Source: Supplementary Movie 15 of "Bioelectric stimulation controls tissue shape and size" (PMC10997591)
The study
The authors apply direct-current electric fields to hollow epithelial tissues, mainly cysts of MDCK canine kidney cells in gel, and film how their size and shape respond.

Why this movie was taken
It tests domes, a pseudo-3D structure in an MDCK sheet on a flat substrate. In domes the basal surface faces inwards, the opposite of cysts. The RFP-E-cadherin MDCK cells were treated with 25 µM LY294002, a PI3K inhibitor, at a dose chosen to limit directed cell migration in the field, so that dome behaviour could be seen without it. Eight cropped regions are shown in two rows of four, each with domes and the surrounding cell sheet. Images are 10x phase contrast in grey; no fluorescence is shown. Frames are 5 min apart, from 0 to 70 min on the printed clock. Labels read "Field OFF" or "9mA Field -->" (field directed to the right). Scale bar 250 µm.

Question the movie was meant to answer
Do the domes change in size or shape when the field is on, and how much does the surrounding sheet move?

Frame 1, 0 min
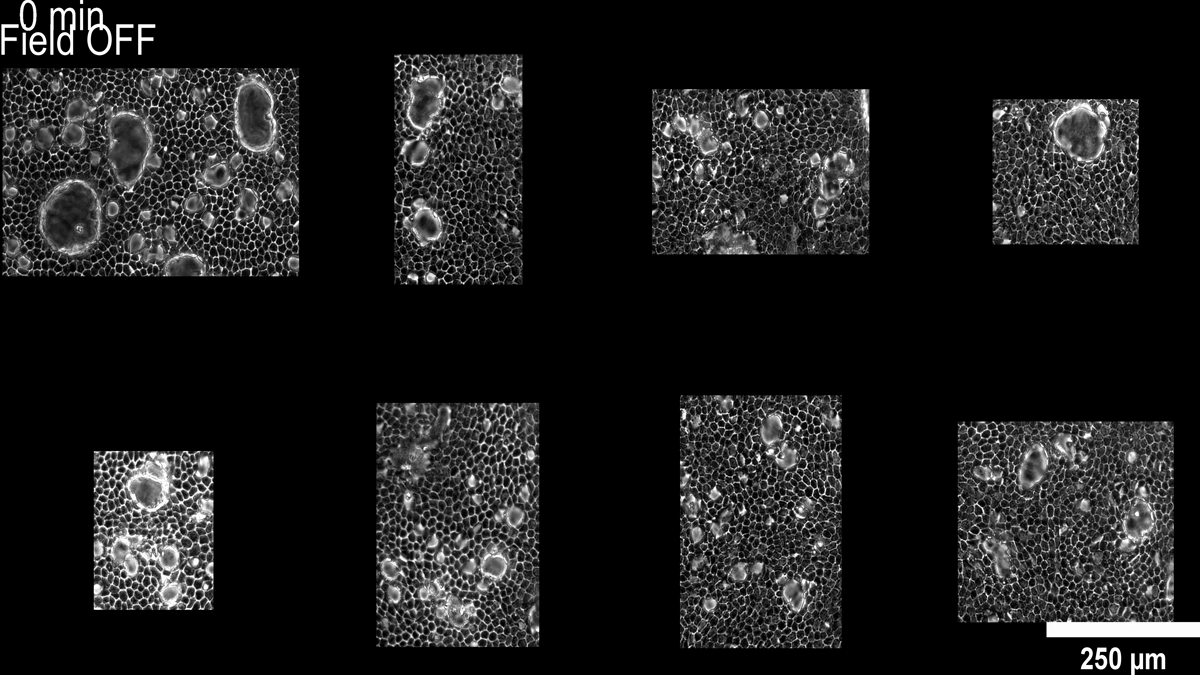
These MDCK kidney cells form a sealed, one-cell-thick sheet whose domes are blisters of fluid trapped beneath it. From other work, tight junctions seal neighbouring cells, and Na⁺/K⁺-ATPase in the basolateral membrane drives salt absorption from the apical side; water follows and collects under the cells. Where pressure overcomes adhesion to the substrate, the sheet lifts, and dome size then reflects pumping in, leakage out, cell tension and attachment at the margin. Apical membranes face the medium and basal membranes the trapped fluid, the reverse of a cyst.

The field will push ions and current across this barrier, so the test is whether the domes gain or lose fluid, or deform along its axis. PI3K signalling helps cells steer in electric fields, so LY294002 should limit directed migration that could otherwise drag or reshape them.

With the field off, the sheet is confluent, its cells packed as cobblestones with continuous phase-bright borders and no open gaps. Domes range from blisters a few cells wide to ones roughly 100 µm across; their blurred roofs and bright rims fit cells raised out of focus, and several are lobed. Such standing domes imply the epithelium is holding fluid, but one frame cannot show whether they are steady.

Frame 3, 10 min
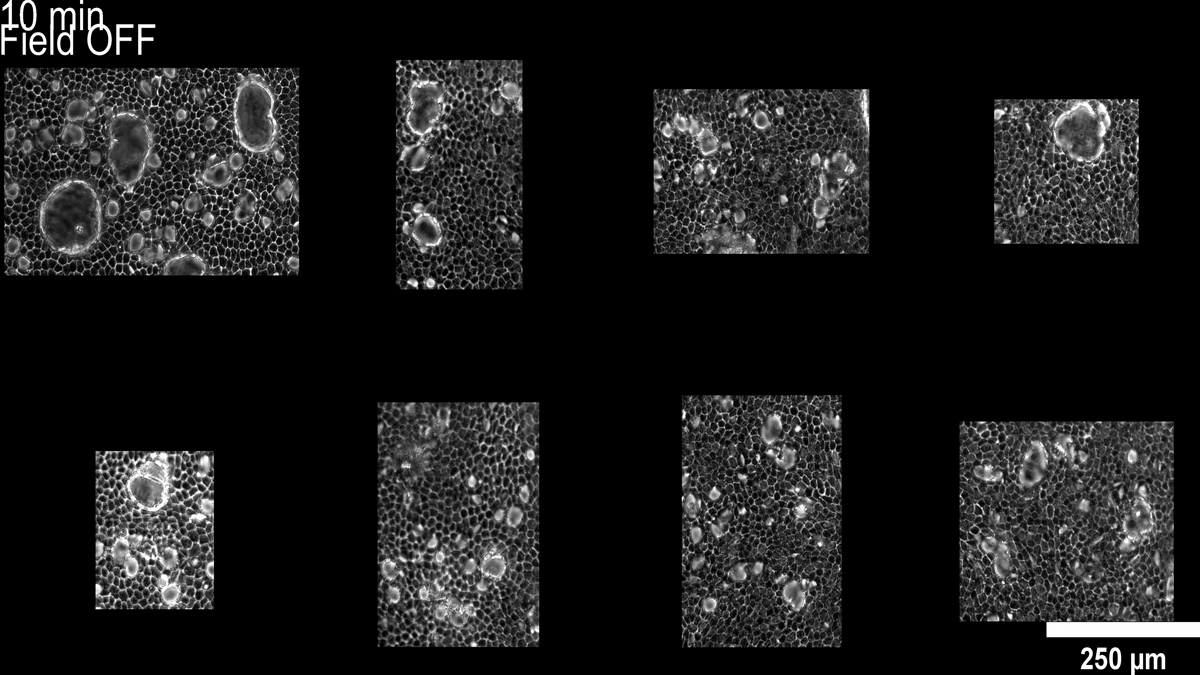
The largest domes are close to steady before the field comes on, so over ten minutes the fluid pumped beneath them is roughly balanced by leakage back. The biggest blister keeps its footprint to within a few per cent, the indented and lobed domes keep their outlines, and the paired dome keeps the bright partition between its two lobes. Projected outlines would miss a modest change in height.

Some medium domes look slightly narrower than at the start, including a round one among a cluster of small domes and another below the paired dome. A slow net leak from smaller pockets would do this, but focus softens after the first frame, so part of the change may be optical. Other small domes alter only in rim and roof texture.

The surrounding cells stay packed with continuous borders and largely keep their neighbours. The small displacements carry whole regions together, as image alignment would, so they are not evidence of migration. LY294002 may contribute to this quiet, but a dense sheet without a field is expected to move little anyway.

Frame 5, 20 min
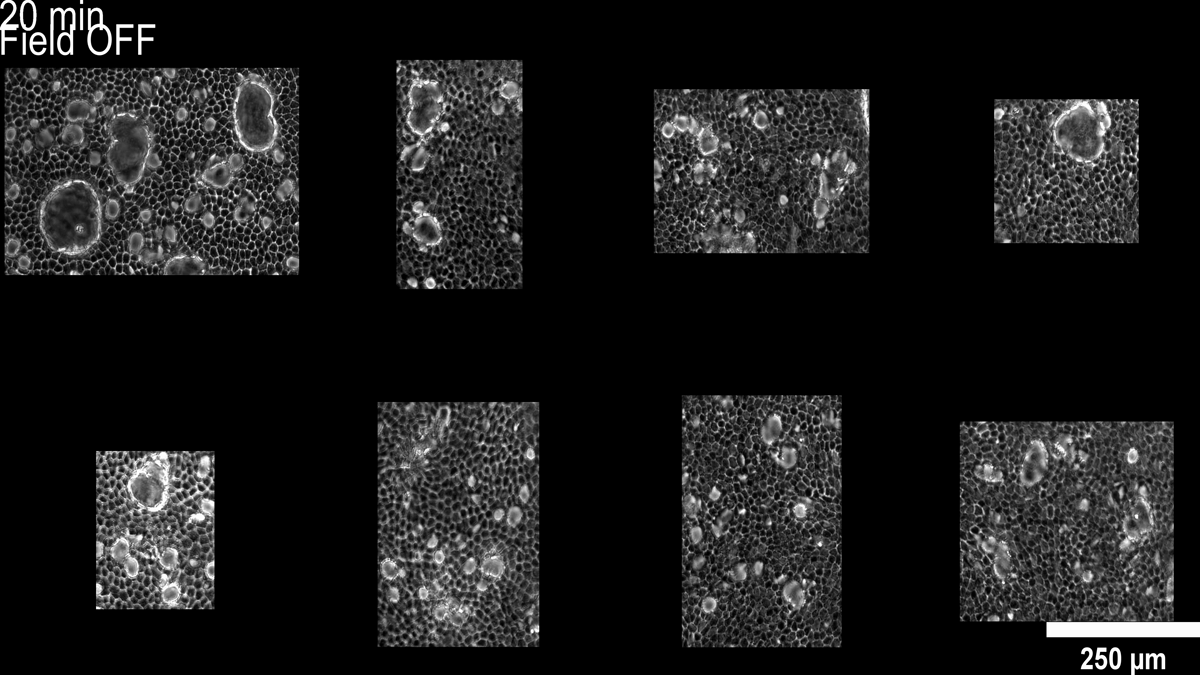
The largest domes are still holding their fluid without the field, while several medium ones slacken. The round dome among the small domes low in the puckered region loses about a quarter of its footprint, an oval dome elsewhere crumples, and a broad pocket beside a small round dome loses its dark interior. Net leakage from these pockets would explain smaller footprints and looser roofs better than focus alone, since focus now changes little.

The paired dome remodels differently: the partition between its lobes thins by 15 min and is gone by 20 min, while the outer margin barely changes. If that line was a fold or a strip of cells still attached to the substrate, pressure probably peeled it free and joined the two pockets. This would redistribute fluid rather than add it, although a change in roof curvature could also hide the line.

At the puckered patch, fine lines converge on a bright spot and a narrow ridge beside it becomes better defined. The surrounding cells remain packed without directed flow, so isolated mergers or wrinkles need not be field effects.

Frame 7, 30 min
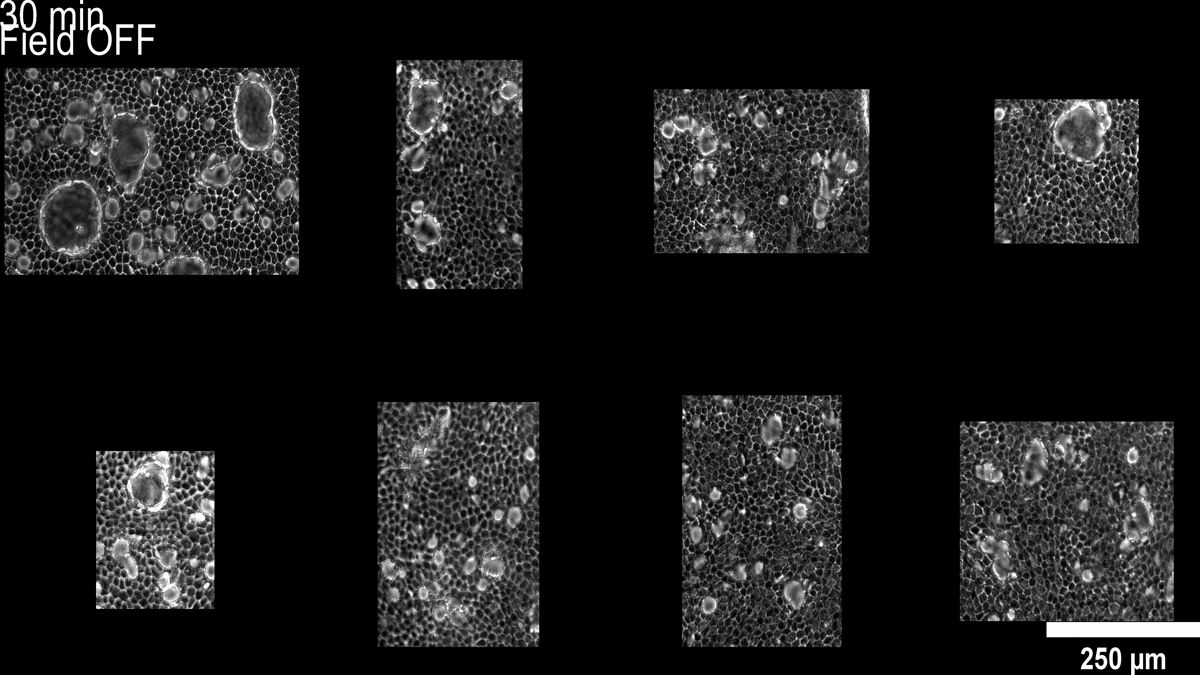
The largest domes remain near fluid balance through a third field-free ten minutes, but smaller pockets keep losing volume or roof tension. The biggest blister and the lobed dome hold their footprints to within a few per cent. In contrast, a small dome low in the puckered region flattens into a textured patch, the broad pocket beside a small round dome narrows to a crumpled strip, and the lowest dome in the column becomes smaller and more creased. Leakage that slightly exceeds pumping would empty small pockets visibly while hardly marking large ones; LY294002 could contribute, but there is no undrugged sheet here to compare.

The puckered patch persists: fine lines still converge on its bright spot, while the adjoining ridge looks more wrinkled along its length, as slack raised sheet would.

The surrounding cells stay tightly packed and show no directed flow. The baseline is therefore stable large domes and partly deflating medium ones; a field response should stand out as a shared reversal of that trend or a common axis of deformation.

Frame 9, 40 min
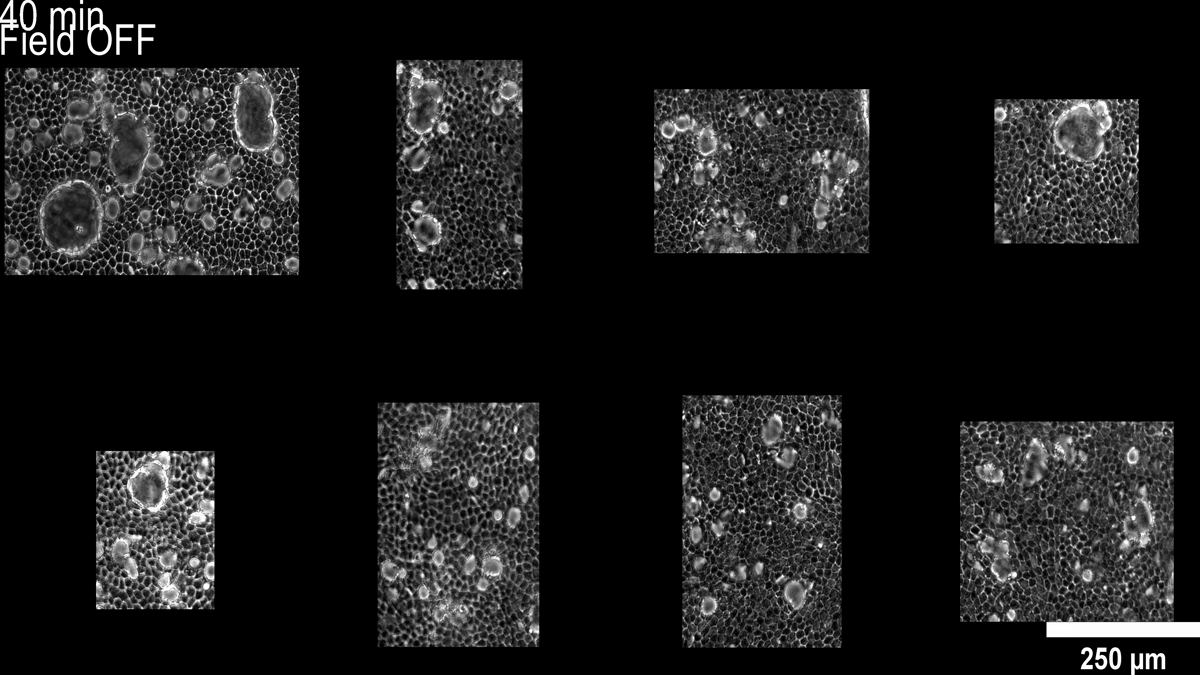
The largest domes stay near fluid balance with the field still off, but the slow slackening now reaches a larger dome: one cut by the edge of its region loses its smooth roof and crumples. A medium dome low in the puckered region and another below the paired dome stay smaller than at the start, which fits continuing net fluid loss. The merged dome shows no return of its former partition, so its two pockets probably remain connected.

New lifting occurs alongside this loss. Beside the puckered patch, a bright point about 10 µm across becomes a round blister about 20 µm across, so pressure there probably peels up a few cells. A small dome lower in that region and another beside the top dome of the column also look rounder. Meanwhile the ridge beside the pucker blends further into wrinkled sheet.

Pockets therefore fill and empty independently, which argues against a uniform change in transport across the sheet. The cells around the domes keep continuous borders and show no directed flow, so the monolayer is still intact and quiet in LY294002.

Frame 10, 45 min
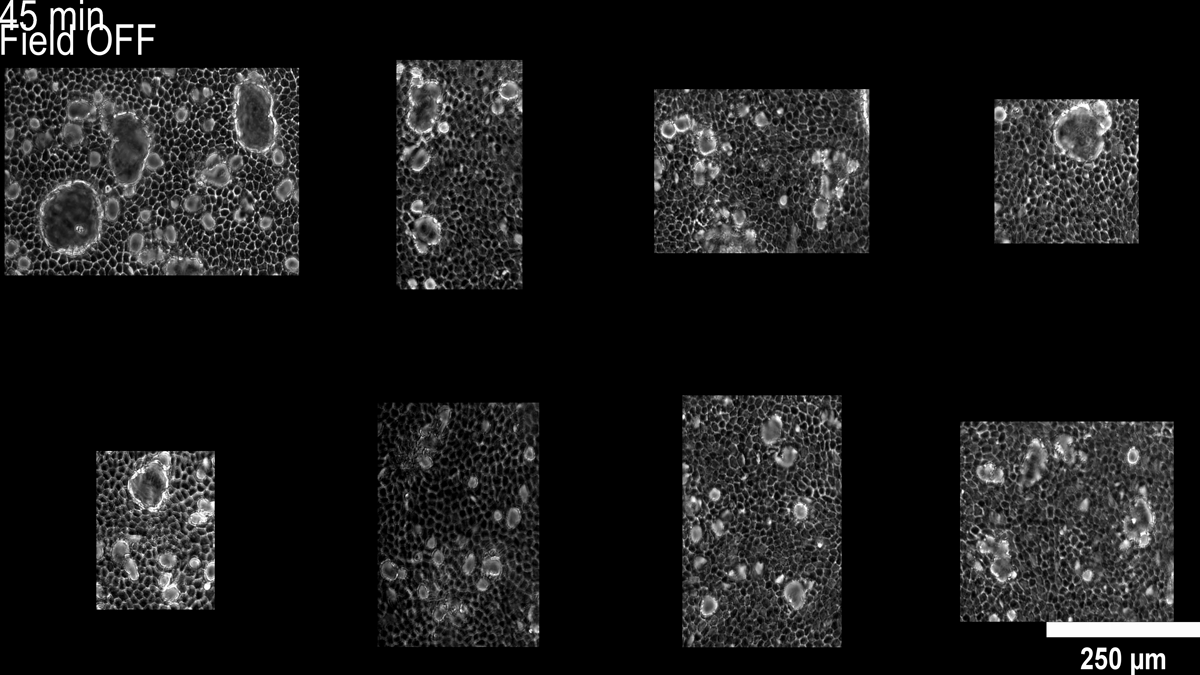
The largest domes still hold their fluid at 45 min with the field off, but several medium domes remain slack. The round dome low in the puckered region and the one below the paired dome are each now only about half their starting footprint, so leakage has slightly outpaced pumping in these pockets.

The puckered patch is the main site of change. Its ridge, which had been blending into wrinkled sheet, again has a distinct edge and a rounded end, and the new blister beside the pucker is more sharply outlined. Here the loosely attached sheet may be refilling or shifting its folds, against the slackening elsewhere, although focus could contribute. The whole region also darkens, flat cells and domes together, which points to illumination or contrast rather than fluid loss.

The surrounding cells keep their neighbours and continuous borders, with no directed flow, so the baseline includes both gradual deflation and local filling.

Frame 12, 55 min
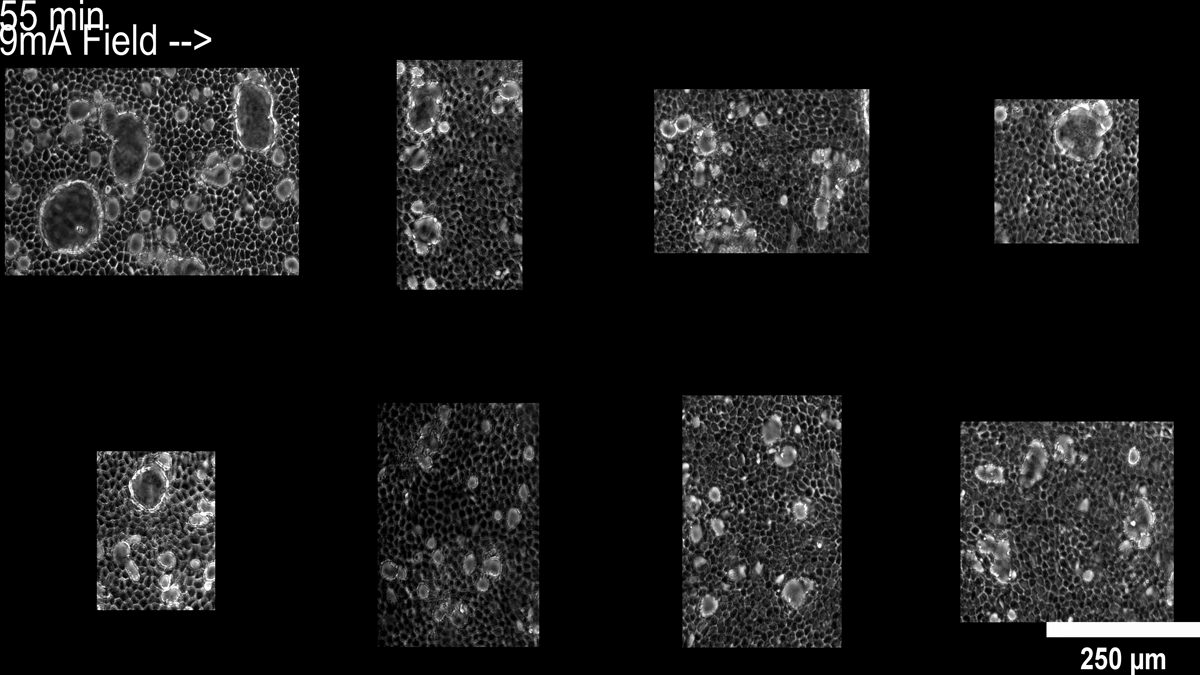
The field is now on, applied between 50 and 55 min, and the domes show no large or shared response in these first minutes at most. The largest blisters keep nearly the same footprint, with no common stretch along the field axis, so the fluid balance and tight-junction seal have not visibly failed. Any early change in ion and water transport is still too small to show in outline.

The changes since 45 min mostly came before the field. Two medium domes in one region are rounder, as a tauter roof or slight filling would produce, but they already look so at 50 min with the field off. Beside the puckered patch, a second swelling with a dark interior has also risen by 50 min, next to the small blister there. Between 50 and 55 min these domes barely change, and the medium domes that slackened earlier stay small, so none of this filling can be credited to the field.

The surrounding cells keep their neighbours and borders without directed flow, though five minutes is probably too short to test whether LY294002 limits migration.

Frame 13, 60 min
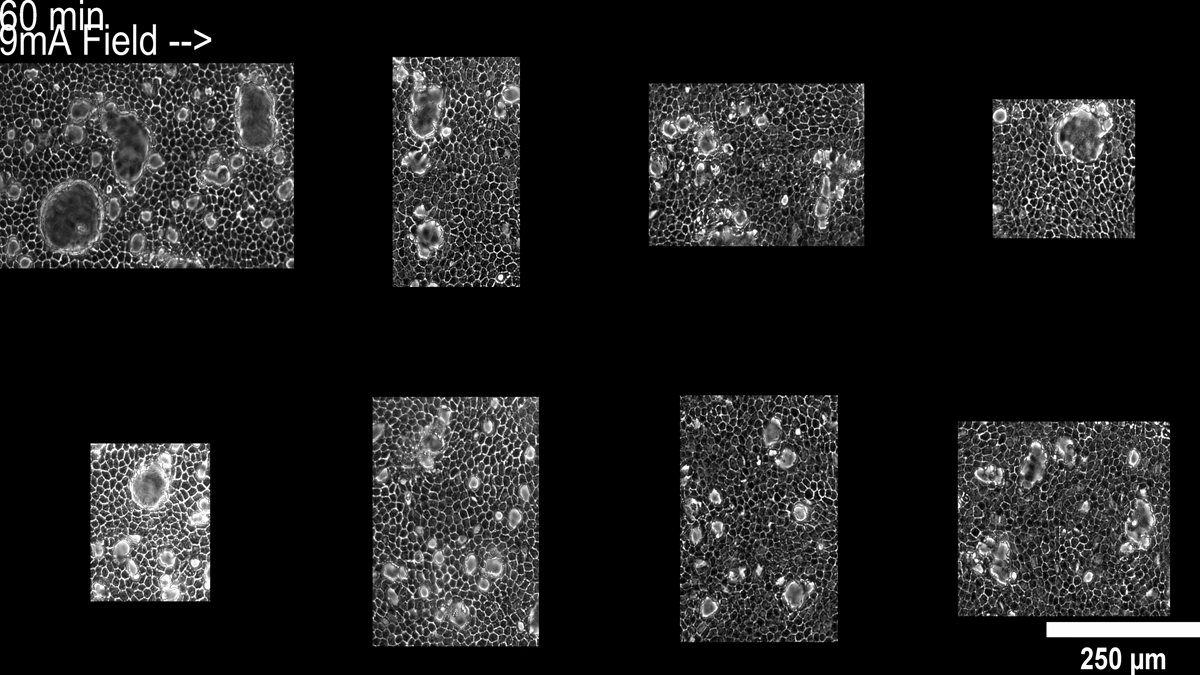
Five to ten minutes into the field, the largest domes still hold their fluid. The big round blister and its tall neighbour keep nearly the same footprint, with no shared swelling, collapse or stretch along the field axis. The elongated dome's lower end looks blunter, possibly from a small redistribution of fluid or roof tension.

Smaller domes diverge. Around the puckered patch, wrinkled areas now look like smooth, rounded swellings, as refilling would produce, and this continues a rearrangement that began before the field. In the column of domes, the middle one becomes creased and the lower one more irregular, suggesting slacker roofs. Borders sharpen and dome rims soften almost everywhere, so a focus shift probably explains part of both changes.

The surrounding cells remain a continuous cobblestone sheet without clear rightward flow or gaps. That fits limited migration under LY294002, but any slower dome response may need longer to appear.

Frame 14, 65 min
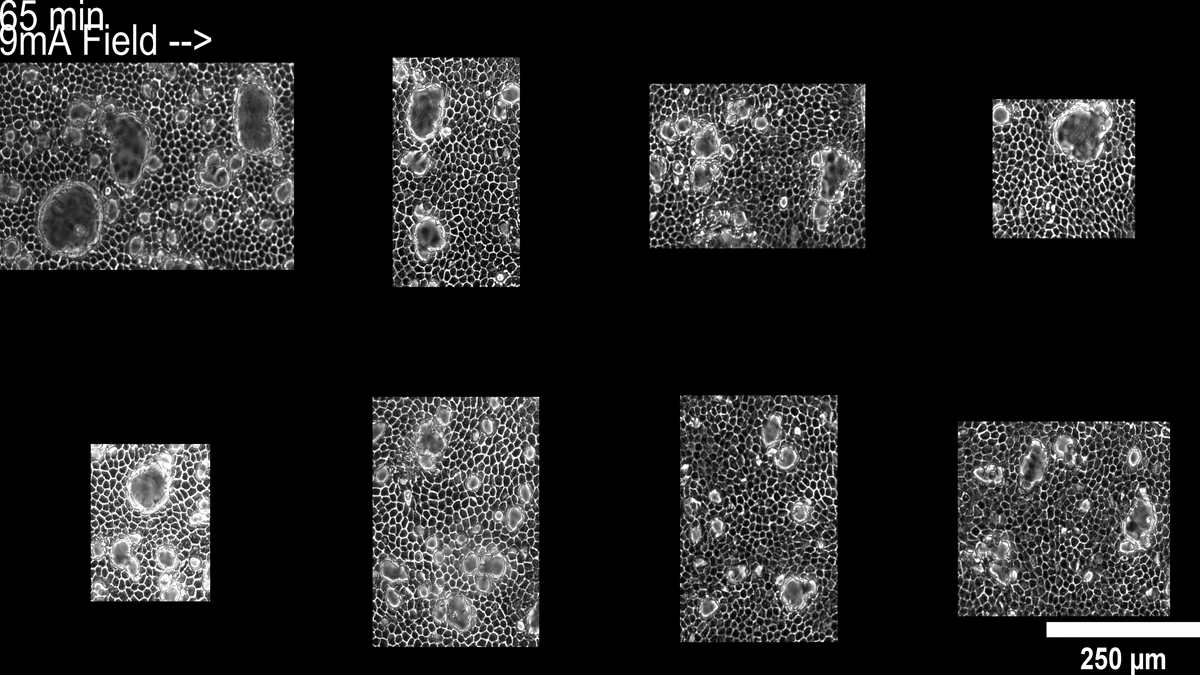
The domes are now probably gaining fluid: 10 to 15 min into the field, many small and medium domes widen together, the first shared change in the movie and a reversal of the earlier slackening. Several medium domes roughly double their footprint within these five minutes. Around the puckered patch, the swelling beside the pucker broadens, and lower in that region a crumpled cluster rises into one large dome while neighbours enlarge until their rims touch. In another region, a crumpled raised strip opens into a broad dome with a dark interior. The sheet was already in sharp focus at 60 min, so refocusing alone would not widen footprints this way.

The field-driven current probably shifts ions across the sheet, so water follows into the space beneath and pressure peels back loosely attached cells. The response reaches some larger domes: the formerly paired dome widens by about a third and the top dome of the column also swells. The biggest blister hardly changes in outline, though it could gain height unseen. Growth is not clearly elongated along the field. At the puckered patch the field seems to amplify filling that had begun without it.

The surrounding cells keep their neighbours without rightward flow, so bulk migration is unlikely to be the cause.

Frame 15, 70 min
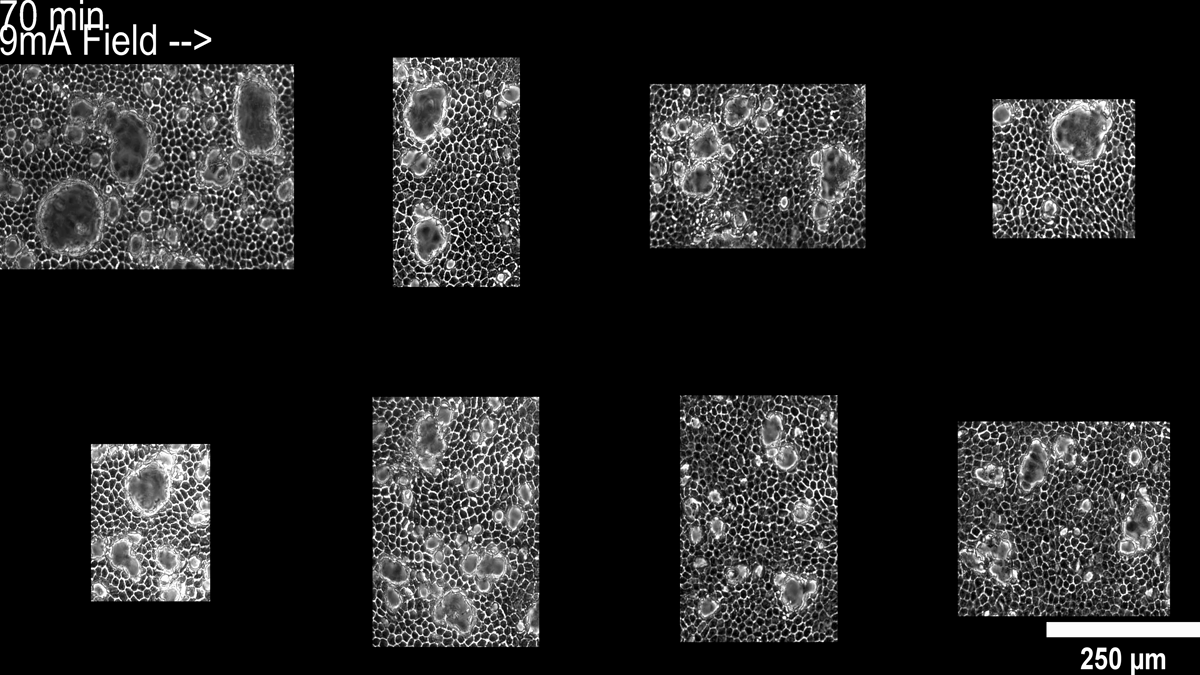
The domes keep filling through 15 to 20 min of field, which strengthens the reading at 65 min that fluid is entering beneath the sheet, although most domes grow less in this step than in the previous one. In the column of domes, the top and lower ones broaden further and are now smooth, while the middle one loses some of its creases, as a tauter roof would. In another region, a broad new dome rises where the sheet was only crumpled, and its neighbours enlarge with dark interiors. A ring a few cells wide in the flat sheet beneath the large lobed dome is probably a new blister, and others appear near the puckered patch, so pressure is probably lifting cells that had been attached.

The biggest blister still barely widens, but the formerly paired dome is now over a third wider in footprint than before the field, so size alone does not decide which domes respond; attachment at the margin may. Nothing stretches consistently along the field axis, which fits raised internal pressure better than pulling.

The surrounding cells keep their neighbours without measurable rightward flow, at most about 2 µm since 60 min, so swelling does not require visible migration. Field-driven ion transport with water following remains the likely cause, but the movie shows neither ion flow nor whether swelling reverses when the field stops.

